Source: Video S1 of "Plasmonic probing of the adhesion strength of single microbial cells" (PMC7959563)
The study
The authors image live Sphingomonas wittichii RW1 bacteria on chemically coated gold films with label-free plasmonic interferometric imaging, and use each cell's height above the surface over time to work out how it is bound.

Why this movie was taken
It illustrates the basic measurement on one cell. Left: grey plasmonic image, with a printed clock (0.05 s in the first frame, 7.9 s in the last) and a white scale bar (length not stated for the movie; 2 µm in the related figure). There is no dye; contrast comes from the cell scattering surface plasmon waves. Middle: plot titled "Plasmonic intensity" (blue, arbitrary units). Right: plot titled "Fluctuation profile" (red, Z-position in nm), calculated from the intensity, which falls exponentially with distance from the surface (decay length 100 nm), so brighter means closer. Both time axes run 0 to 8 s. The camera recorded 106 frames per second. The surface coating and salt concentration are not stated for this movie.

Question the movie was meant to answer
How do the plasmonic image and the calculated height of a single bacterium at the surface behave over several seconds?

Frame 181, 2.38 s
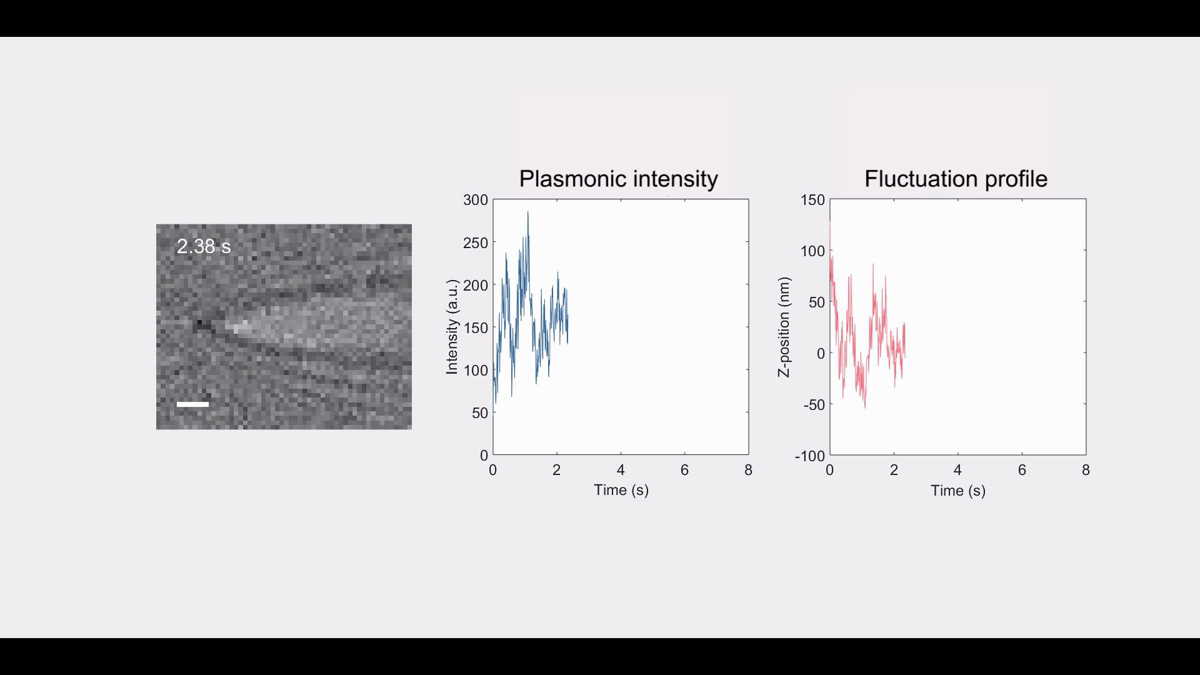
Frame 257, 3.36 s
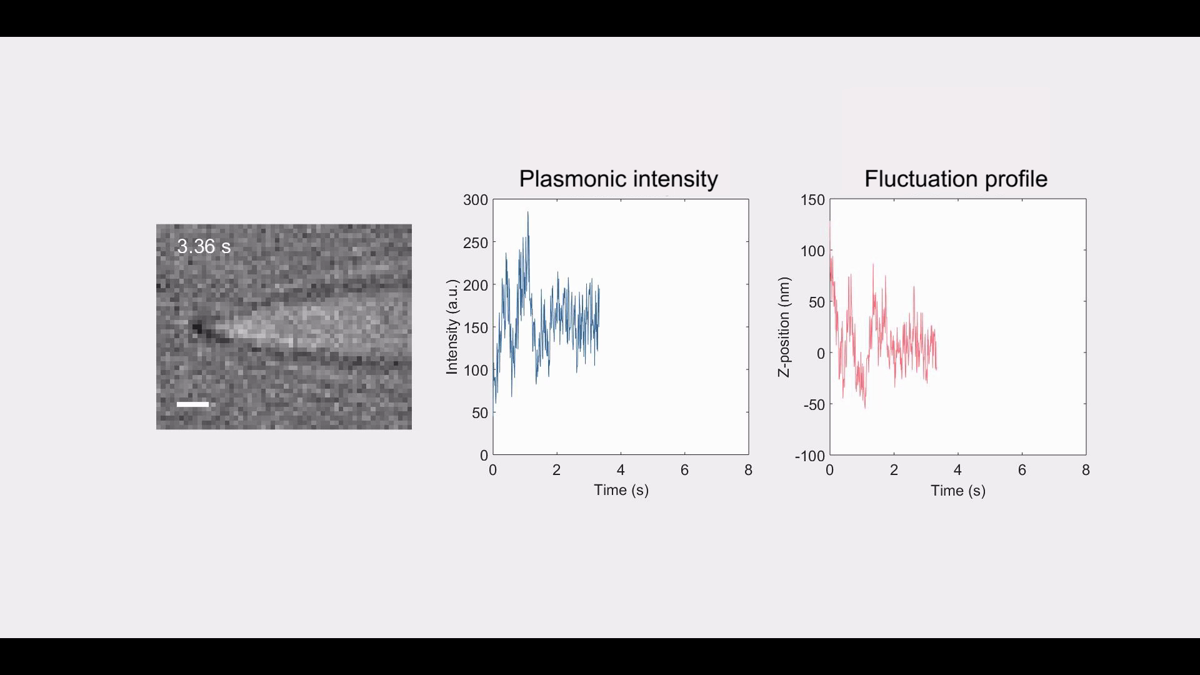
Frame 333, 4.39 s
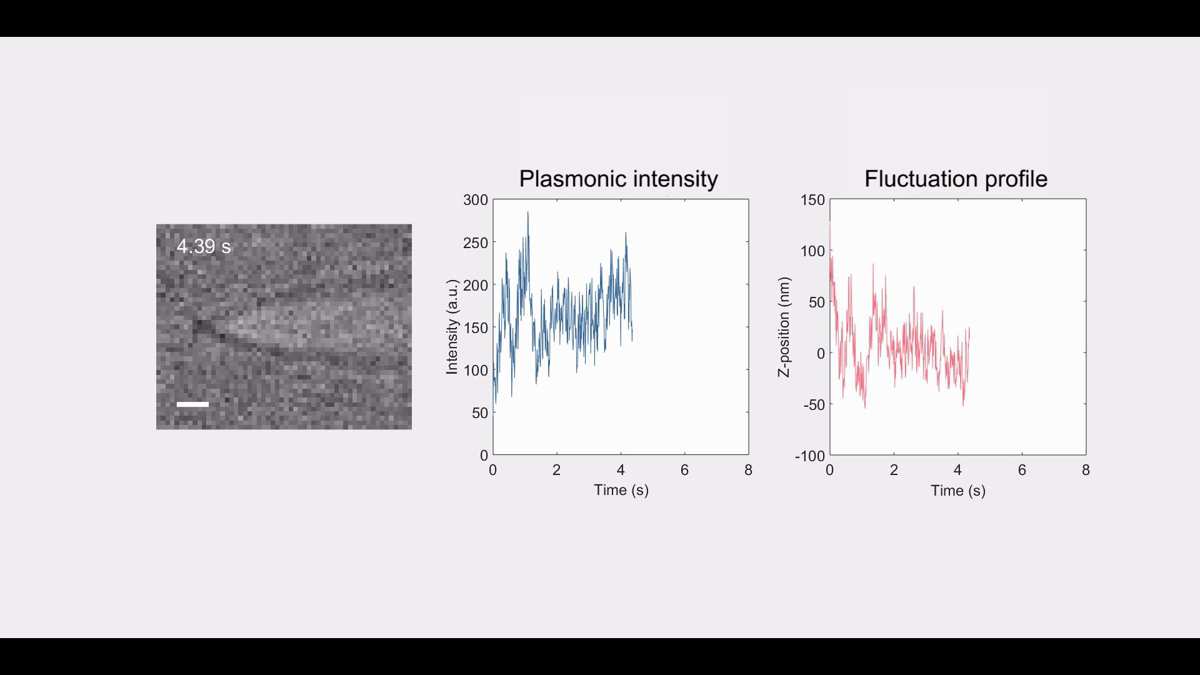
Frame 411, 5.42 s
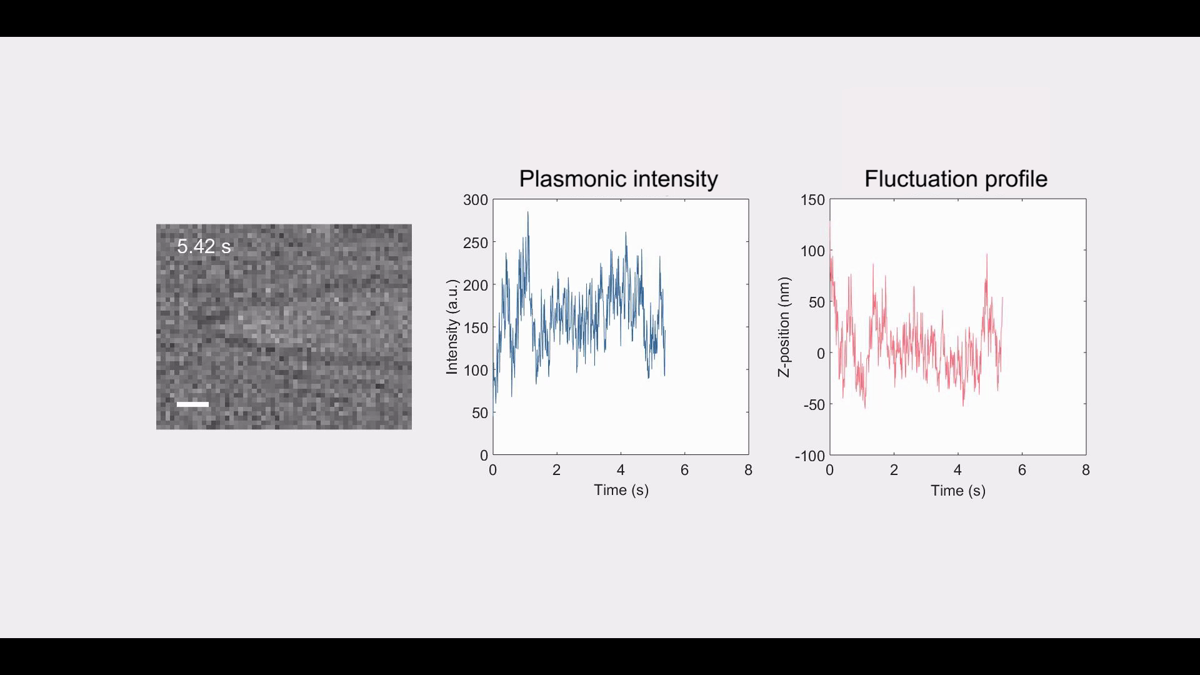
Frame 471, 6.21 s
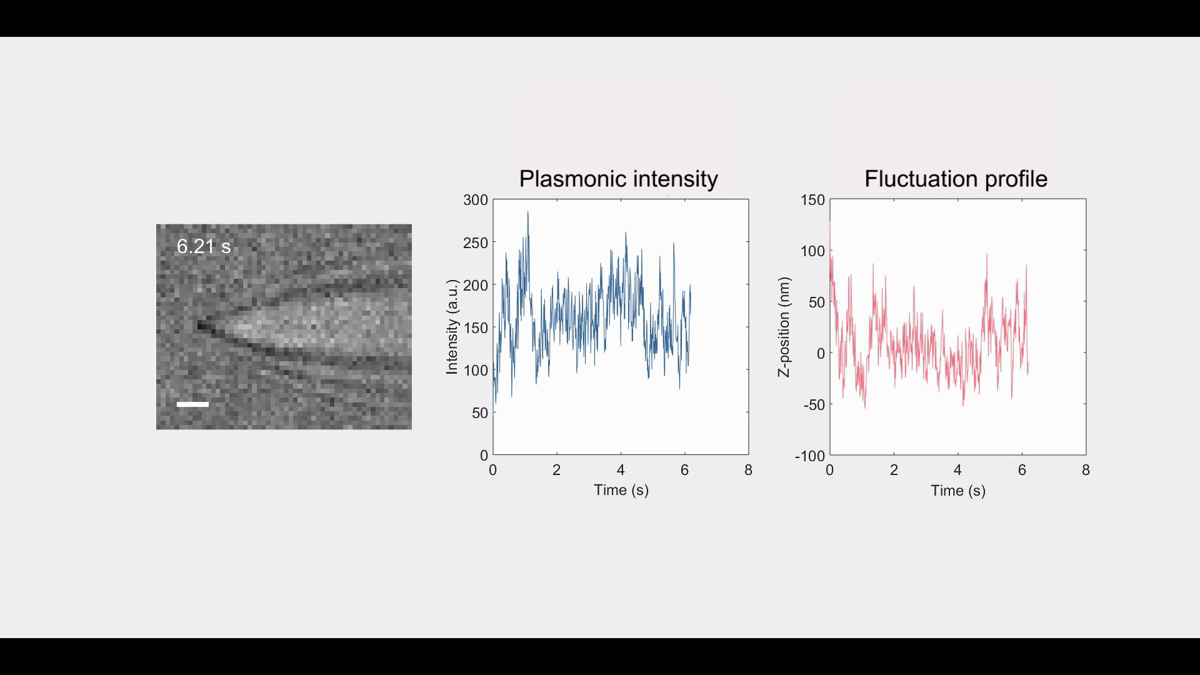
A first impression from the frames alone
Step-like loss of a close spell: the cell stays close for about 1 s, then moves to a looser level within about 0.2 s. Seen: from about 3.7 to 4.7 s the plotted intensity centres near 190 units. It then falls within about 0.2 s to a minimum near 90 and stays mostly around 120-150 until brief inward jabs. The image almost disappears at 4.95 s. A second close spell (about 6.5-7.7 s) also ends in an outward move. Established: a micrometre-sized cell on a single linear soft spring in water should lose memory of its position within tens of milliseconds, so levels lasting about a second are unexpected for one simple tether. Inference: a surface polymer or appendage may form a second, short-lived bond and release it, which would make single bond events readable without dye. Slow motion in a viscous polymer layer is a serious alternative, because there are only two examples and the overall height distribution appears to have one peak.

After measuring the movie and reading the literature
Weakly held bacterium lifts away after close spell
In one cell, one complete spell of about a second close to a gold surface ended with the bacterium moving away within about 0.2 seconds, but this recording fits ordinary random bobbing on a soft polymer layer about as well as it fits a bond letting go.

What cannot be tested comes first: without killed cells, a fixed particle, polymer removal, a fixed marker or long raw recordings, the cause of this event stays open.

A weakly held bacterium bobs above the surface, and the movie converts its brightness into height. The reader saw the cell stay close for about a second, let go within 0.2 s and settle at a looser level, and suggested bond release. The claim rests on one cell and two spells, one of them followed through its drop.

That spell and drop are real. Plotted intensity averages 192 over 3.7-4.7 s, then 131-137. The image itself gives 1.16 falling to 0.66. The looser level is not there: the cell is near average again by about 5.2 s. The fall is a ramp over four or five distinct images.

Height memory is 0.13 s. Random motion with such memory gives a comparable event in about one 8-s run in seven, but that test could not find simulated switching either. A test that finds 62-75% of simulated switching is borderline for plotted height (p 0.067). On image brightness the simplest random model is rejected, without a positive control and including the opening approach. Yet two levels win on BIC in only 1 of 5 comparisons, by 1.5 units. Skewed motion, which the paper reports, might produce this mixture; I did not simulate it. Continuous motion in a soft polymer layer is the more economical account, not a proven one.

The image adds a sideways shift that follows brightness (0.77; noise control 0.01) and accompanies the drop. Its size varies with method. At 2.67 s a larger remainder, after removing brightness, ends abruptly. Rocking, a changed contact or stage motion could explain these; brightness may not be height alone.

In Video S2, one unstable cell wanders (sd 28.5 nm) and one stable cell does not (3.4 nm); neither was tested for discrete steps.

The source paper appears to plot this very event: Fig. 1C has snapshots at 4.65 and 4.90 s, without discussing steps or dwell times. Tethers that detach and re-attach, with position memory of tenths of seconds to seconds, were proposed for adhering cocci in 2017 (PMC5491521). The event is published and the proposed mechanism known; only a demonstrated single release would be new, and one event cannot show that. Useful next steps are long raw recordings, joint height and sideways tracking, and a fixed marker.

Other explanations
(1) Reversible attachment and release of one or a few polymer tethers: about 25%. For: the likelihood ratios above; smaller spread in the close spell (8.8 nm against 12-17.5 nm); sideways position near zero on average over 2.7-3.4 and 3.7-4.7 s and displaced at the drop. Against: BIC does not decide; the cell returns in about 0.3 s; 1 completed event; the log conversion enlarges noise when the cell is far, which also gives unequal spread. Dwell-time distribution untested.
(2) Rocking or pivoting of the rod, so that brightness is not pure height: about 40% as a contributor, overlapping with the lead. For: shift correlates with amplitude at 0.77, against 0.01 in a noise-only control; upper and lower flanks shift unequally. Against: a linear link leaves a large slow remainder (sd 0.95); orientation is unresolved; an optical pattern change with height could mimic it.
(3) Stage motion, lamp or the passing neighbour as cause of the drop: about 5%. The left background does not follow the trace; the neighbour is present only at about 0.5-1.1 s and after 7.85 s. Stage motion cannot be excluded for the sideways shifts: the background-map check was inconclusive.
(4) Active movement (flagellum, pilus): about 5%; untested.

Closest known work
PMC5491521 (opened at passages; 2017): eight coccal strains on glass linger in nanoscopic regions, lose 50% of autocorrelation in 0.02-0.4 s and all of it in 5-10 s, explained by tethers that detach and re-attach; simulated tether residence ranges from milliseconds to seconds and individual residence times are stated to be beyond experimental reach. Same: time scale and proposed mechanism. Differs: in-plane motion, no height, no single release. PMC7959563 (source, opened): same trace, equilibrium analysis only. Left as new: nothing demonstrated; an unproven joint reading of height and sideways shift in one cell. PMC4256016 (yielding tethers) and PMC7747464 (plasmonic imaging of polymer-tethered particles) were seen in search only, not opened.

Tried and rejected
- First template fit used crop bounds including the white page border and gave near-constant amplitude; discarded and redone (then 18).
- Spell-then-drop contrast test: not significant, but lacks power by its own positive control.
- Three-level model: worse BIC.
- Background-map check for stage motion: inconclusive.
- Size of sideways shift: depends on template smoothing and method, so only its direction is used.
- The reader's premise of second-long levels: measured memory is about 0.13 s, still longer than the reader's tens of milliseconds, a figure I did not test.

